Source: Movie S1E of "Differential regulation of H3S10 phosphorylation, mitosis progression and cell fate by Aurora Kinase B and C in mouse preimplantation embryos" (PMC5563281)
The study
The authors raise or lower the mitotic kinases Aurora B (AurkB) and Aurora C (AurkC) in part of the mouse preimplantation embryo, by injecting mRNA or siRNA, and test what this does to cell division and later cell fate.

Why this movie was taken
It is one of five representative movies (control, AurkB or AurkC overexpression, AurkB or AurkC knock-down); this one should be the AurkC knock-down. At the 2-cell stage, one blastomere was injected with AurkC siRNA plus Securin-mCherry mRNA (red, reports the amount of securin protein) and H2B-GFP mRNA (green, chromosomes); overlap looks yellow. The other blastomere was not injected. Single panel, fluorescence over a transmitted-light view, 20x objective. One frame every 15 min; the printed clock runs from 17100 to 28800 s, its zero point not stated. Scale bar 100 µm.

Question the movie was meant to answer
How do the securin signal and the chromosomes of the injected blastomere change over time, and does it divide during the recording?

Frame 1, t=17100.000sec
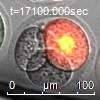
This is a mouse embryo inside its zona pellucida, caught between the 2- and 4-cell stages. The two unlabelled cells are probably daughters of the uninjected blastomere, whereas the injected blastomere is still one large, undivided cell, so it lags its sister.

In a normal mitosis, securin holds separase inactive until every kinetochore is properly attached to the spindle. The checkpoint then releases APC/C-Cdc20, securin is destroyed, and separase cuts cohesin so that sister chromatids part. Aurora B and C, in the chromosomal passenger complex, destabilise faulty attachments and support the checkpoint. Depleting AurkC therefore tests whether this cell needs it to time securin loss or to segregate chromosomes correctly. In mouse 2-cell embryos, however, securin destruction has been found to begin at nuclear envelope breakdown, before the spindle is complete (PMC10965688), so falling securin alone would not announce anaphase here. The frame cannot show how deep the knock-down is.

The injected cell is probably in late G2 or prophase. H2B-GFP fills one rounded mass about 18–20 µm across, the size of a nucleus, and little of it lies in the cytoplasm, so the envelope is probably intact. Its slightly ragged edge leaves room for early condensation. Securin-mCherry fills the cytoplasm at a level that partly saturates the display, so APC/C has not cleared it. Two separating chromatin masses would signal anaphase.

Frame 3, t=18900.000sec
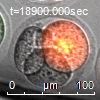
The injected blastomere has probably just broken down its nuclear envelope and entered prometaphase. Fifteen minutes into this interval H2B-GFP still filled a bright, compact, rounded mass. By 18900 s that mass has become a fainter, patchy, oblique cluster, while cytoplasmic H2B-GFP has risen by almost half. Loss of the nuclear barrier, between 18000 and 18900 s, would explain both changes: unincorporated H2B-GFP spreads through the cell, leaving the histone bound to condensed chromosomes. Focus drift could dim the chromatin but would not readily explain the cytoplasmic gain.

The cell has also become rounder, consistent with cortical tightening at mitotic entry. Securin-mCherry remains abundant, with no clear loss yet, and no separated chromatin masses or furrow are visible. With mitosis just beginning, retained securin is expected and says nothing yet about AurkC loss.

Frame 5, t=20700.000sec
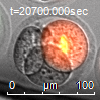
The injected blastomere is gathering its chromosomes onto what is probably a metaphase plate seen nearly edge-on. The patchy H2B-GFP cluster condensed within 15 minutes into one bright, knobbly band about 21 µm long and 10 µm wide, and kept that size for the next 15. Spindle microtubules and kinetochore motors would drive this congression, though the spindle is unlabelled. The sequence strengthens the reading that the cell had entered prometaphase by 18900 s.

AurkC siRNA has therefore not prevented gross alignment. Residual AurkC may suffice, or AurkB may cover for it, since the two kinases share the passenger complex and overlap in function in other mouse cells. The band's uneven outline leaves room for a few unaligned chromosomes or faulty attachments, which this resolution would miss.

Securin-mCherry stays high and the cell remains round, with no furrow or parted chromatin. About half an hour to three quarters of an hour after probable envelope breakdown, APC/C has not visibly cleared much securin, although display saturation could hide a small early loss. Checkpoint inhibition could be holding it, but reporter still being made from the injected mRNA would also keep the level up; nothing here indicates an abnormal delay.

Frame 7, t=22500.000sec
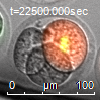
The injected blastomere begins to lose securin while its sister chromatids stay apparently together. Securin-mCherry falls in both 15-minute steps, by about a fifth overall where the display is not saturated, so APC/C-Cdc20 has probably begun to act; bleaching is a less likely cause because the signal had held steady under the same imaging. In normal mouse 2-cell embryos APC/C substrates start to fall soon after envelope breakdown (PMC10965688), and the study's control cell also begins a gradual decline at about this stage.

The H2B-GFP chromatin stays one connected mass, but the tapered band has become lumpier, with a broad lobe joined to a narrower one. Its long axis also swings by roughly 10–15°, so the plate is probably turning; chromosomes still oscillating or correcting their attachments are also possible, and late prometaphase fits as well as metaphase. The lobes lie along the band's length and do not move apart, so they are not segregating sister sets. The cell stays round, without a furrow.

About an hour has passed since probable envelope breakdown. The second mitosis took a median of about 57 to 77 minutes from breakdown to anaphase in another study (PMC5575289), so this is not a clear AurkC-dependent delay.

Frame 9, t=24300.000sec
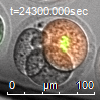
The injected blastomere keeps destroying securin, although its sister chromatids have not visibly parted. Securin-mCherry falls at a steady pace through both 15-minute steps, leaving a substantial cytoplasmic pool. H2B-GFP stays bright and now dominates over the chromosomes, so a focus shift, which should weaken both signals, explains this poorly. Bleaching may contribute a little, but APC/C-Cdc20 activity is the likelier cause, continuing the loss that had begun by 22500 s.

The chromatin remains a single lumpy band with no furrow, so separase has probably not yet cut enough cohesin. Remaining securin, including the extra made from the injected mRNA, may still restrain it, as may Cdk1-cyclin B.

Falling securin with the plate still whole is not in itself abnormal. The study's control cell, carrying the same reporters, also loses about half its securin by this stage while its plate stays intact, and 2-cell embryos normally start this destruction before anaphase is near (PMC10965688). At roughly 90 minutes after probable envelope breakdown, mitosis is longer than other studies report for this division, but the control has not divided by this stage either, so no delay can be attributed to AurkC loss.

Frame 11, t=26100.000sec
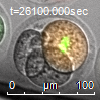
The injected blastomere has lost about half its securin without visibly entering anaphase. Securin-mCherry falls again in the first 15 minutes and then pauses, while H2B-GFP stays bright, so the decline has been gradual rather than one sharp drop. The chromosomes remain one connected, uneven mass about 20 µm long with a bulge on one flank, and its long axis has swung a little further, as a slowly turning plate would. No sister sets separate, and the cell stays round without a furrow.

A gradual decline does not require a failing or half-active checkpoint. In mouse 2-cell embryos APC/C is already active while the spindle assembles (PMC10965688), and the study's control cell likewise loses securin slowly over about two hours with its plate intact. Anaphase would then wait until securin and Cdk1-cyclin B fall low enough to free separase, and extra securin made from the injected mRNA would lengthen that wait. Poorly attached kinetochores left uncorrected after AurkC depletion remain possible, but nothing here reports them.

Roughly two hours have passed since probable envelope breakdown. That exceeds published timings for this division, but the control cell is also undivided at this stage, although it retains a smaller share of its securin. A delay caused by AurkC loss is therefore not shown.

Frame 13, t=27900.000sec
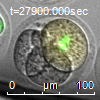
The injected blastomere loses much of its remaining securin and still has not visibly entered anaphase. Securin-mCherry drops in both 15-minute steps, while H2B-GFP stays bright on the chromosomes. Bleaching looks unlikely as the main cause, because the securin signal held nearly steady through early mitosis under repeated imaging; APC/C-driven destruction remains the better reading, with reduced synthesis in mitosis a possible contributor.

The chromosomes form a mass roughly 18–19 µm by 11 µm with two joined lobes, hardly wider than before. The band's long axis has swung further in the same direction, by more than 30° since it formed, while the neighbouring cells kept their places. A turning or tilting plate therefore explains the changing outline better than loosening does. Very early anaphase cannot be excluded, but no clear gap or furrow is visible.

About 2.5 hours after probable envelope breakdown, this mitosis is long by published standards, but the study's control cell also still holds its plate at this point. The clearer difference is that the control has by then cleared about nine-tenths of its securin, whereas this cell keeps roughly a quarter to a third. The remaining pool may still inhibit separase; slower APC/C activity after AurkC depletion or a larger dose of injected securin could each explain it.

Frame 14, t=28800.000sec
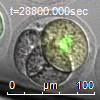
The injected blastomere reaches the end of the recording still in mitosis and undivided, between 2.75 and 3 hours after probable envelope breakdown. Its securin-mCherry hardly changes in this last step, leaving a small pool above background. Its chromosomes stay in one connected mass, now more ragged and knobbly, with no parted sister sets and no furrow. That weakens the very early anaphase I left open at 27900 s, since 15 minutes should usually suffice for clear separation: the study's control and AurkC-overexpressing cells both go from one chromatin mass to two and a furrow between consecutive frames. A tilted plate or loosened alignment could give the ragged outline.

Gradual securin loss is not special to this cell. The control declines in a similar way and divides at roughly 2.5–3 hours, so this cell is at most slightly late when the recording stops, and whether it would divide soon is unknown. It does keep more securin than the control did just before anaphase, which may still restrain separase. A longer arrest is plausible, because another AurkC knock-down embryo in this study holds its chromosomes together for more than 8 hours and fails cytokinesis, but this movie ends too early to show one. Whether weaker APC/C activity, faulty attachments or excess injected securin keeps separase off is a guess.

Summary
Mitosis normally turns on one switch: APC/C-Cdc20 destroys securin, and separase then cuts cohesin. In mouse 2-cell embryos that destruction starts at nuclear envelope breakdown, before the spindle is complete (PMC10965688), so it is a slow fall rather than a late, sharp drop. Here the injected blastomere loses most of its securin without visibly parting its chromatids before the recording stops. At 17100 s it was undivided, probably in late G2 or prophase, beside two unlabelled cells, probably daughters of the uninjected blastomere. Between 18000 and 18900 s its chromatin became patchy, its cytoplasm gained H2B-GFP and the cell rounded, suggesting envelope breakdown. By 19800–20700 s its chromosomes had gathered into a band of about 21 by 10 µm, probably a metaphase plate. Securin-mCherry stayed high until about 20700 s (display saturation may hide small early changes), then fell gradually to about half by 25200–26100 s and a quarter to a third by 27900 s, with little change after. The chromosomes remained one connected mass whose long axis swung by more than 30° and whose outline became ragged. No furrow formed in the 2.75–3 hours after probable envelope breakdown. The study's control cell shows a similar gradual decline with an intact plate and divides at roughly 2.5–3 hours, so this recording does not establish a prolonged mitosis.

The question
The injected blastomere does not divide during the recording. Its securin signal is high at 17100 and 20700 s, falling by 22500 s, lower at 24300 and 26100 s, and low but present at 27900 and 28800 s. Its chromosomes condense, form a band by 20700 s, and later become lumpy and turn without separating. The movie answers the descriptive question clearly, apart from very small chromatid separations and absolute securin amounts. It answers the causal question weakly: it is one cell with a treatment known only from file order, and the control cell divides so close to the time at which this recording ends that neither a delay nor an arrest can be assigned to AurkC loss.

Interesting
1. Securin falls for about two hours with the plate intact, here and in the control, so gradual loss before anaphase belongs to this stage or assay rather than to AurkC loss. What differs is the end point: the control has about a tenth of its securin left just before anaphase, whereas this cell levels off at a quarter to a third. Slower APC/C activity or a larger injected dose could explain that. I am confident of the decline, moderately of the difference, and not of its cause. Test: measure many control and knock-down cells with matched reporter levels, add a cyclin B1 reporter and a separase sensor, and compare non-degradable securin and mCherry-only controls.

2. The chromosome band turns and looks ragged, and is thicker than the control's plate (about 10–11 against 7–8 µm). Spindle rotation or tilt, brighter H2B-GFP, or poor alignment after AurkC depletion could each contribute, so confidence in a defect is low. Test: confocal z-stacks with labelled kinetochores and spindle, Mad1 or Mad2 staining, and rescue with siRNA-resistant AurkC.

3. Another AurkC knock-down embryo in this study (Movie S2) holds its chromosomes together for more than 8 hours and then fails cytokinesis, so this cell may be in the early part of a similar hold. The movie stops too soon to tell. The lag behind its sister is not informative, because the control's injected cell also divides after its uninjected neighbour. Test: follow both sisters from envelope breakdown for at least 10 hours, with control siRNA and uninjected embryos.

